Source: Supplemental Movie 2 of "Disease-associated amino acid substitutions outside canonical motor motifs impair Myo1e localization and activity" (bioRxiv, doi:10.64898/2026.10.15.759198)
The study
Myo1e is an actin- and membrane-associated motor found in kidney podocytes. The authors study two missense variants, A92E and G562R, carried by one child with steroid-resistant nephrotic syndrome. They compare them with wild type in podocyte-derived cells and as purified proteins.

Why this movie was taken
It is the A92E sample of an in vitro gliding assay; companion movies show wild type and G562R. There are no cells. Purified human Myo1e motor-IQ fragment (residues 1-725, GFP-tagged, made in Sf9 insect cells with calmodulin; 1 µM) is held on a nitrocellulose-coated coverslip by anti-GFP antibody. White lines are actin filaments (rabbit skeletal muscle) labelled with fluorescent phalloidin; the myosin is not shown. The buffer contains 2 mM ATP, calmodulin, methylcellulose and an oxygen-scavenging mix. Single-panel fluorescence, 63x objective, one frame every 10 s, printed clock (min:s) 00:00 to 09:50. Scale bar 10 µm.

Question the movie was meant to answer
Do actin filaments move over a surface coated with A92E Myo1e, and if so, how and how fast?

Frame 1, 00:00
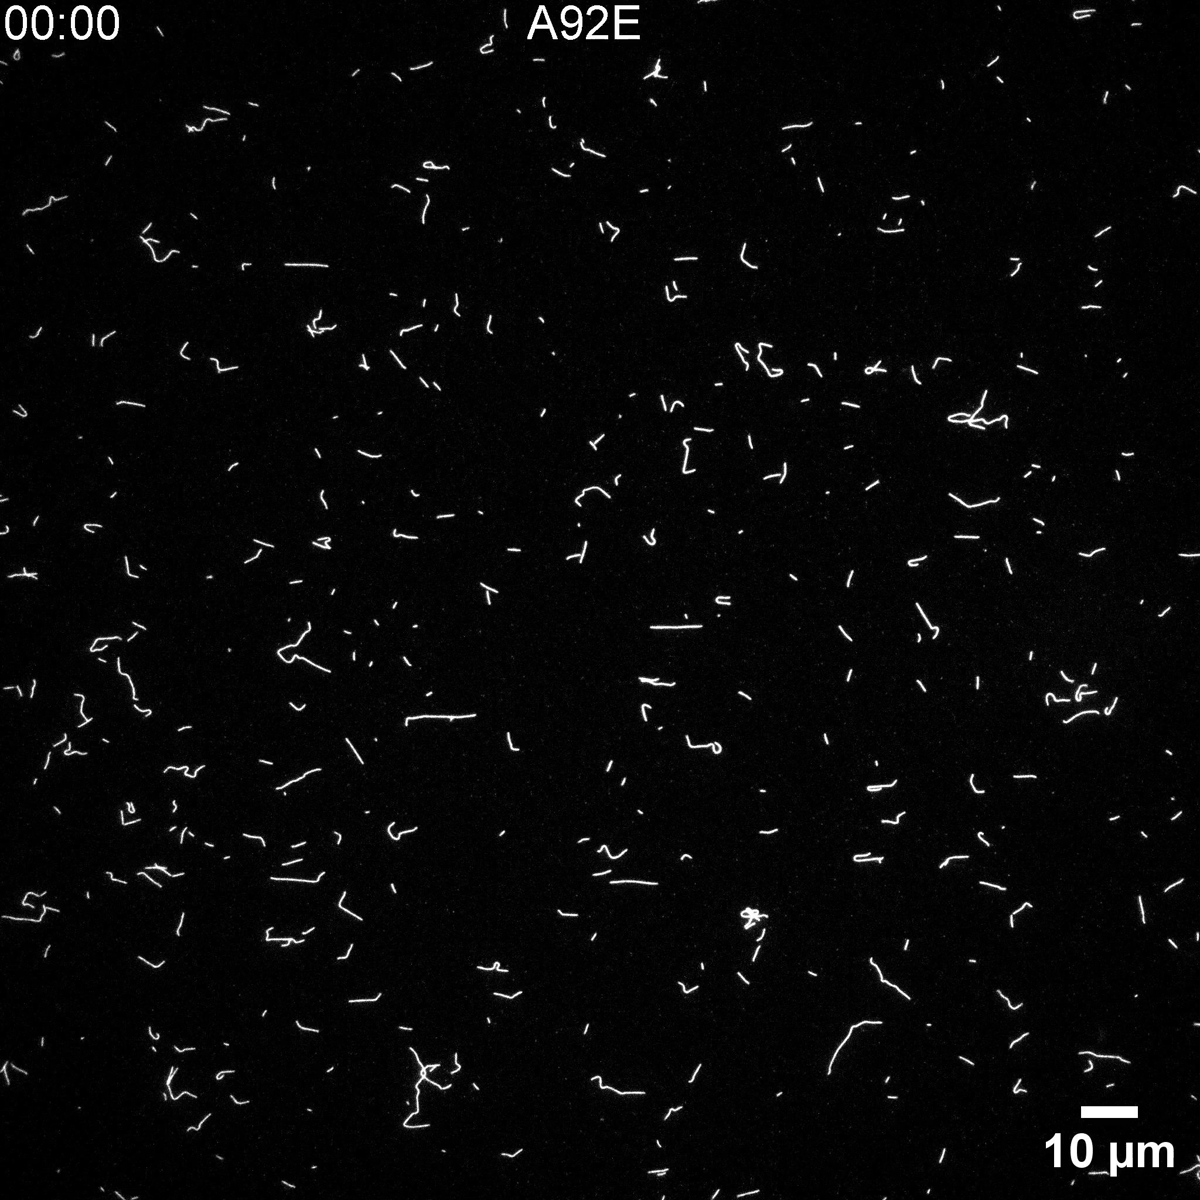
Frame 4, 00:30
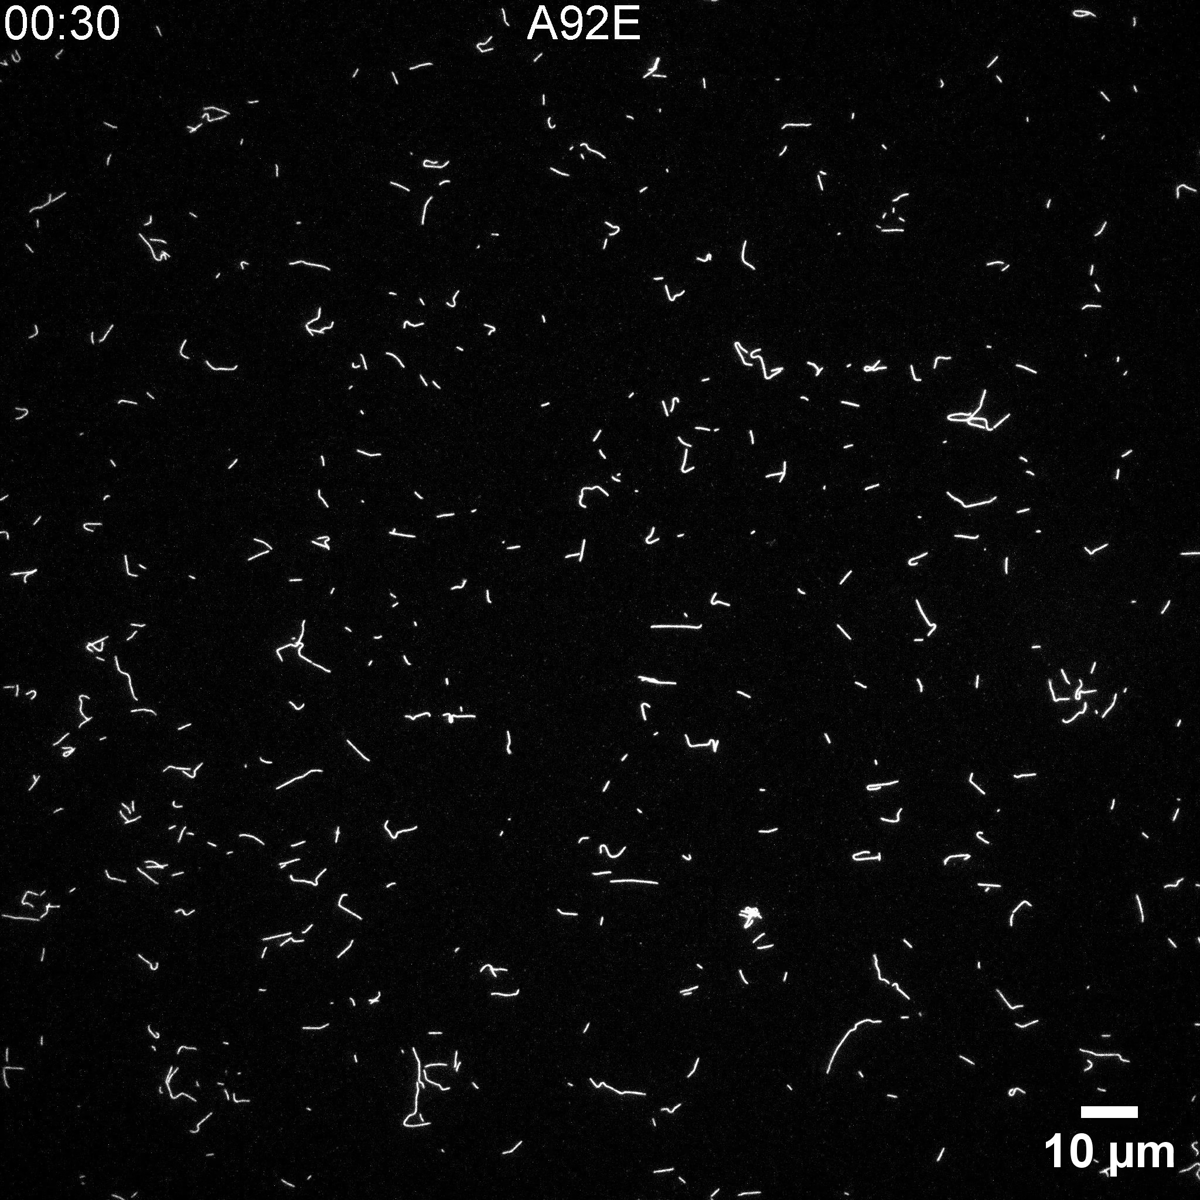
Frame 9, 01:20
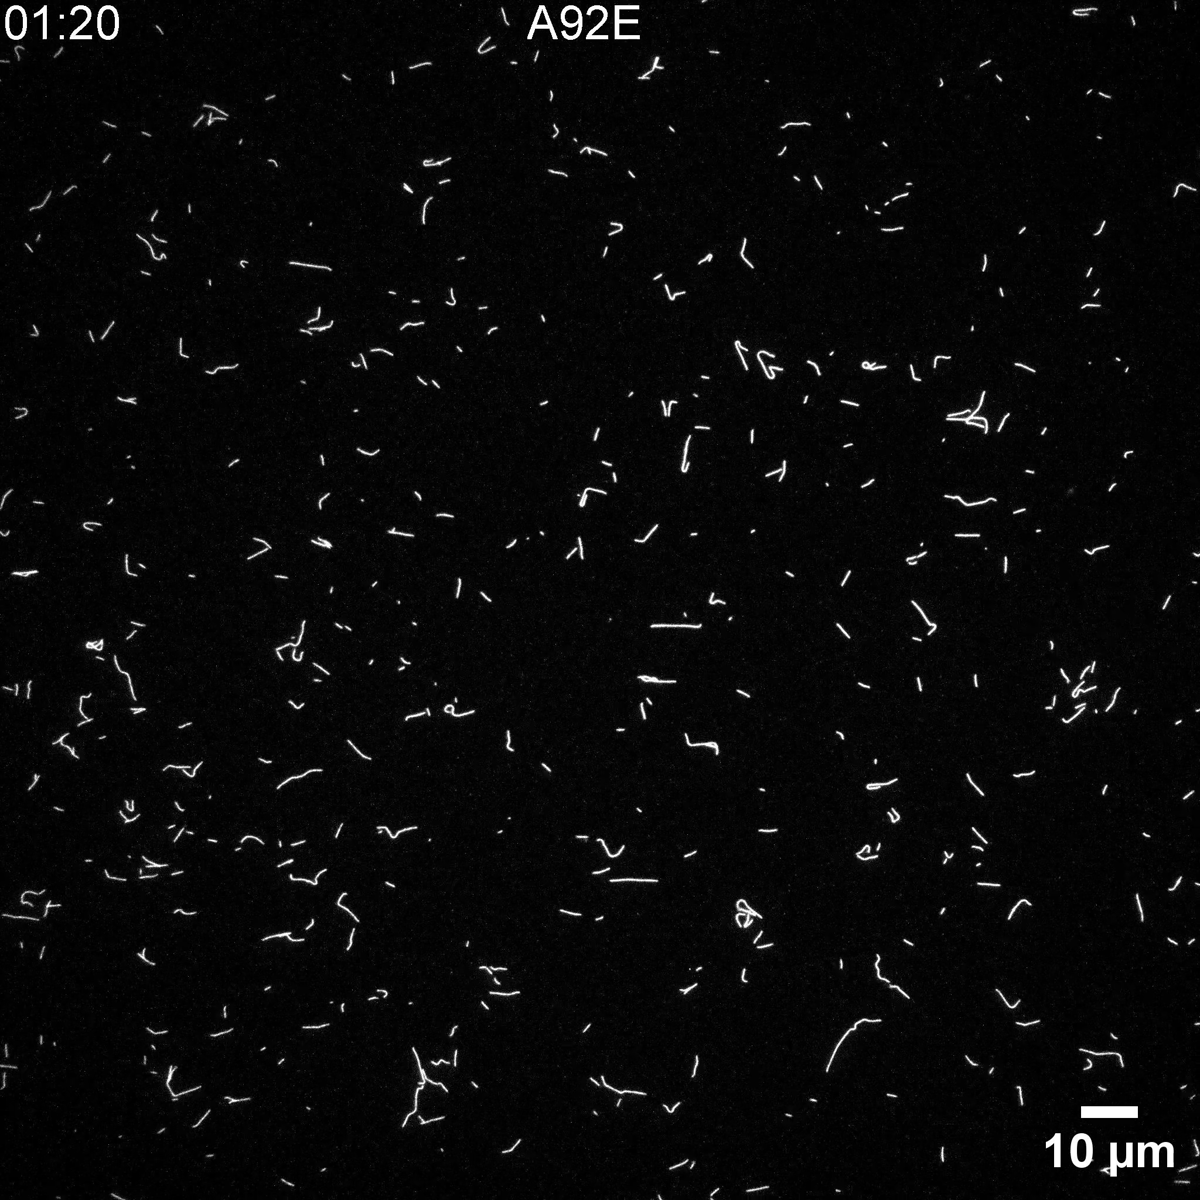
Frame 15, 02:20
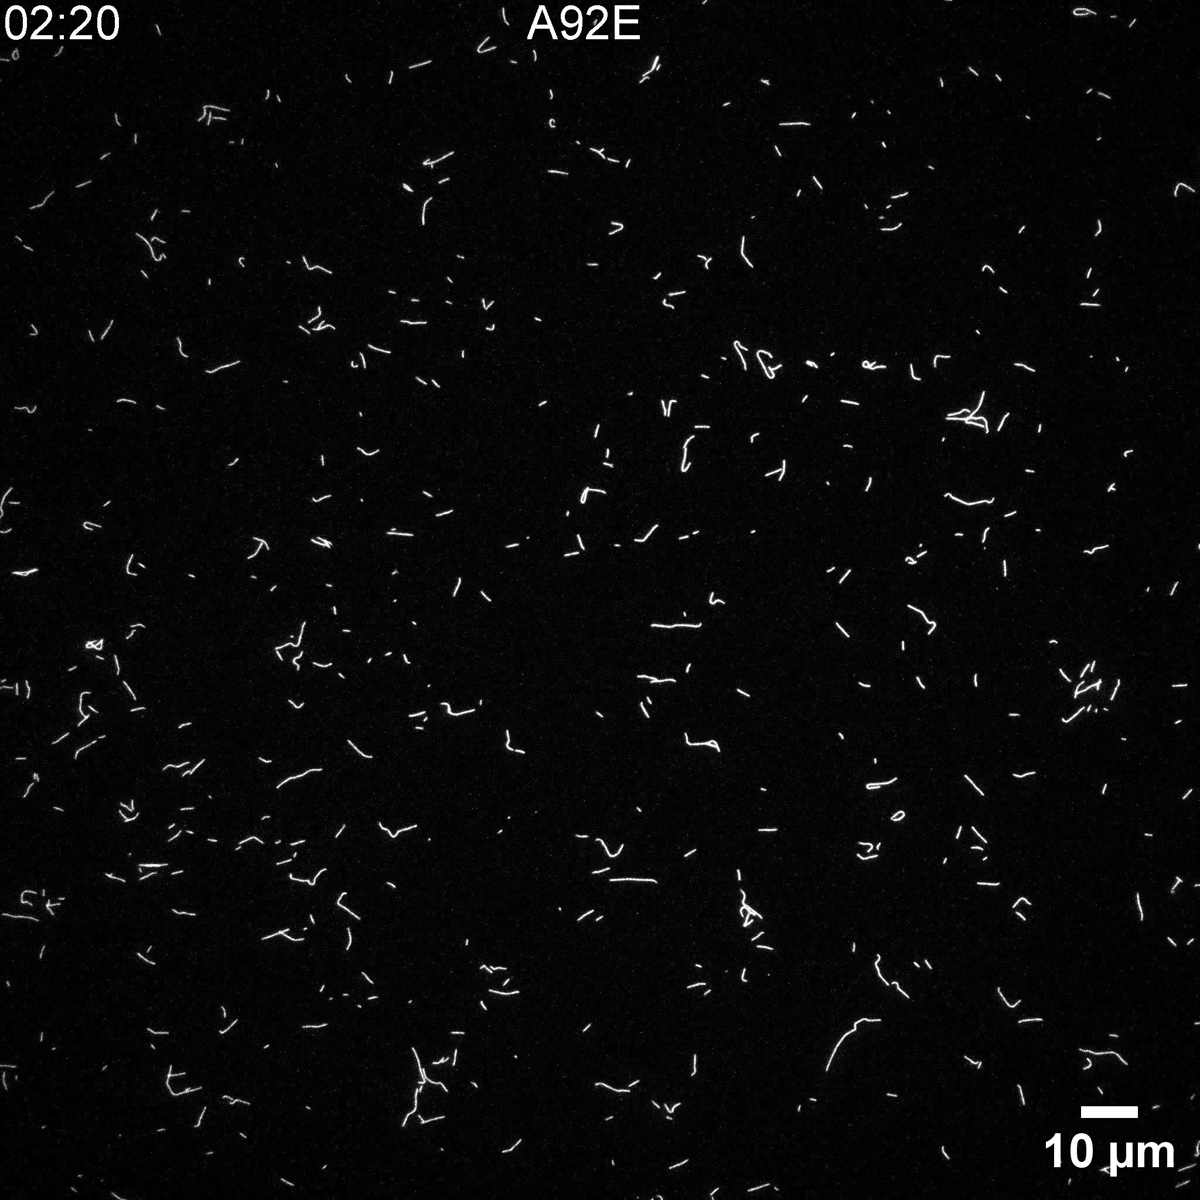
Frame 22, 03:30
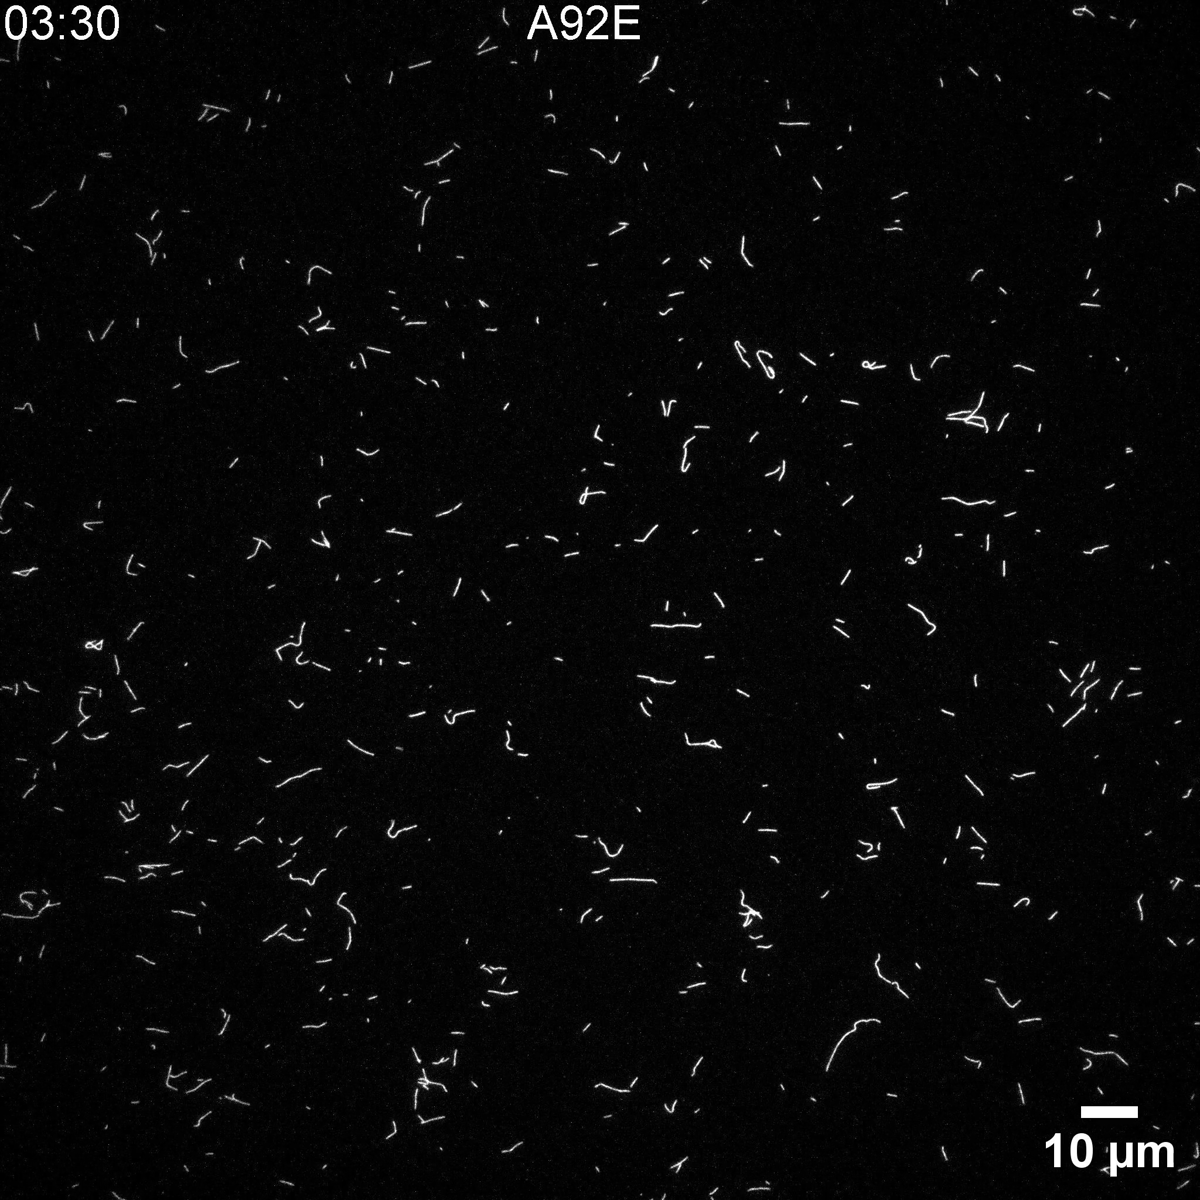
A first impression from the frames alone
A filament end on A92E springs open and is later rewound into a loop at the same place. The frames show a closed loop at one end at 00:00. It opens to a hook by 00:50, stays a hook until about 03:30, curls again by 03:50, is a closed loop by 04:20 and stays looped to the end. The L-shaped end hardly moves. The notes record only the opening. Opening can be passive recoil, but re-forming a loop about 1-2 µm wide in phalloidin-actin (persistence length well above 10 µm from other work) costs bending energy. The likeliest source is heads stroking against a holding point. This would be evidence of force from a filament that shows almost no net transport, so scoring only gliding would call it immobile.

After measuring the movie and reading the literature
Stuck actin filament whips on slow mutant motor
On the slow kidney-disease motor A92E, the free end of a partly stuck actin filament swings, hooks and briefly closes into a loop several times; this is common on the healthy motor and rare on the nearly inactive mutant, so it looks like the already known whipping of a pinned filament, although the motor's role was not tested directly.

The filament is real. Its L-shaped left end is held for ten minutes while its right end changes shape. The first reader's sequence, one loop opening to a hook and then rewinding into a lasting loop, fails at full resolution. By frame 7 the right end is a fork: a short lower tine fixed in place and a longer upper tine, about 3 um, that swings up, right and down, hooks, and closes a loop only briefly, at frames 18 and 41-42. In 33 of the 35 frames from 26 on, the 'closed loop' is an open fork.

Two strands overlap at the fork base, where brightness rises at frame 6 while the neighbouring stem does not. Nothing bright landed. Breakage of the looped end in frames 2-5, or two strands from the start, both fit.

Is the swinging driven by the motor? The direct tests, no ATP and end-labelled actin, are not in the paper's movies, so the cause is untested. Some results speak against simple pushing: the tip jumps 2-3 um between frames, more than published gliding would give; the automatic bending energies are near noise; and the tip is nearly still in most later frames. In favour, the tine's turn in frames 16-26 varies by 80 degrees, against 24-33 expected from heat in a clamped filament, though a hinged base would allow more.

The better evidence is comparative. Held filaments with repeatedly switching parts made up 127 of 247 windows on wild type, 110 of 770 on A92E and 4 of 365 on G562R; by distinct place 80 of 129, 75 of 238 and 4 of 78. Random placement gives 5.3%, 1.4% and 0%. Looking at 12 random hits from each of the two active movies, about 8 (wild type) and 9 (A92E) were true swings. One freed end on G562R flips once and then sits still. This matches heads working on partly held filaments, but it is one movie per protein, and G562R filaments may be glued along their length.

The claim that this uncovers hidden force in a motor that looks immobile is weak: the paper already reports A92E gliding at about 103 nm/s with near-normal ATPase. It does not mention swinging ends in the passages read. Pinned actin that swirls and beats on myosin is known, as is breakage at sharp bends. The swinging share falls with time on wild type as well as on A92E, so no special A92E decline is claimed from it.

Verdict: a real, ordinary pinned-filament behaviour, mis-timed by the first reader, new only as a case for Myo1e.

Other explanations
1) Thermal flailing of a free end (0.12 as sole cause): for, steps exceed the gliding speed, and if the base is a free hinge the clamped estimate is too small; against, closed loops and near absence in G562R (4/365), if ends there are equally free. 2) A second filament imitating a loop: PARTLY TRUE from frame 26; the supposed final loop is two tines in 33 of 35 frames. A new landing is not supported (flat total/stem). Breakage at the bend in frames 2-5, or two strands from the start, stay open. 3) Passive recoil: fits single openings, as in G562R at (985,149), and some A92E detector hits; does not fit repeated closing. 4) Depletion bundling by methylcellulose: may hold the paired stem and closed tip; untested. 5) Drift, duplicate frames, bleaching, display scaling: drift under 3 px, no identical frames, no brightness step; some core saturation early.

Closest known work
Nearest: PMC12056559 (opened, passages), simulated filaments pinned at one end on motors show fluctuation, rotation and beating; it says defects or inactive motors pin actin in real gliding assays, with spiralling, swirling and beating (cites Bourdieu et al. 1995, not opened). Same: pinned filament, motor bed, reversing direction. Different: simulation, 2 um/s motors, no Myo1e. PMC7948409 (opened, passages): heavy meromyosin bends, buckles and breaks actin, usually at sharp turns. Same: possible break at the bend; different: myosin II, gelsolin. PMC7522023 (opened, one passage): Myo1b gliding prunes branched actin; no pinned looping in the passage seen. PMC2443286 (search result only): methylcellulose bundles actin. PMC13738512 is the source preprint. Left as new: only that the known behaviour occurs with Myo1e WT and A92E, and its counts.

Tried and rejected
Automatic bending energy as evidence: near noise, failed at frames 18, 41, 42. Brightness against a reference filament: the first reference box was misplaced and gave erratic values; replaced by total/stem. New filament landing: not supported. 'A92E swinging declines while WT does not': rejected, WT also declines. Detector hits as pure pinned swinging: rejected, about a quarter to a third of the sampled hits are something else. Bright cluster near (745,915) as the target: the L-shaped filament fits better.

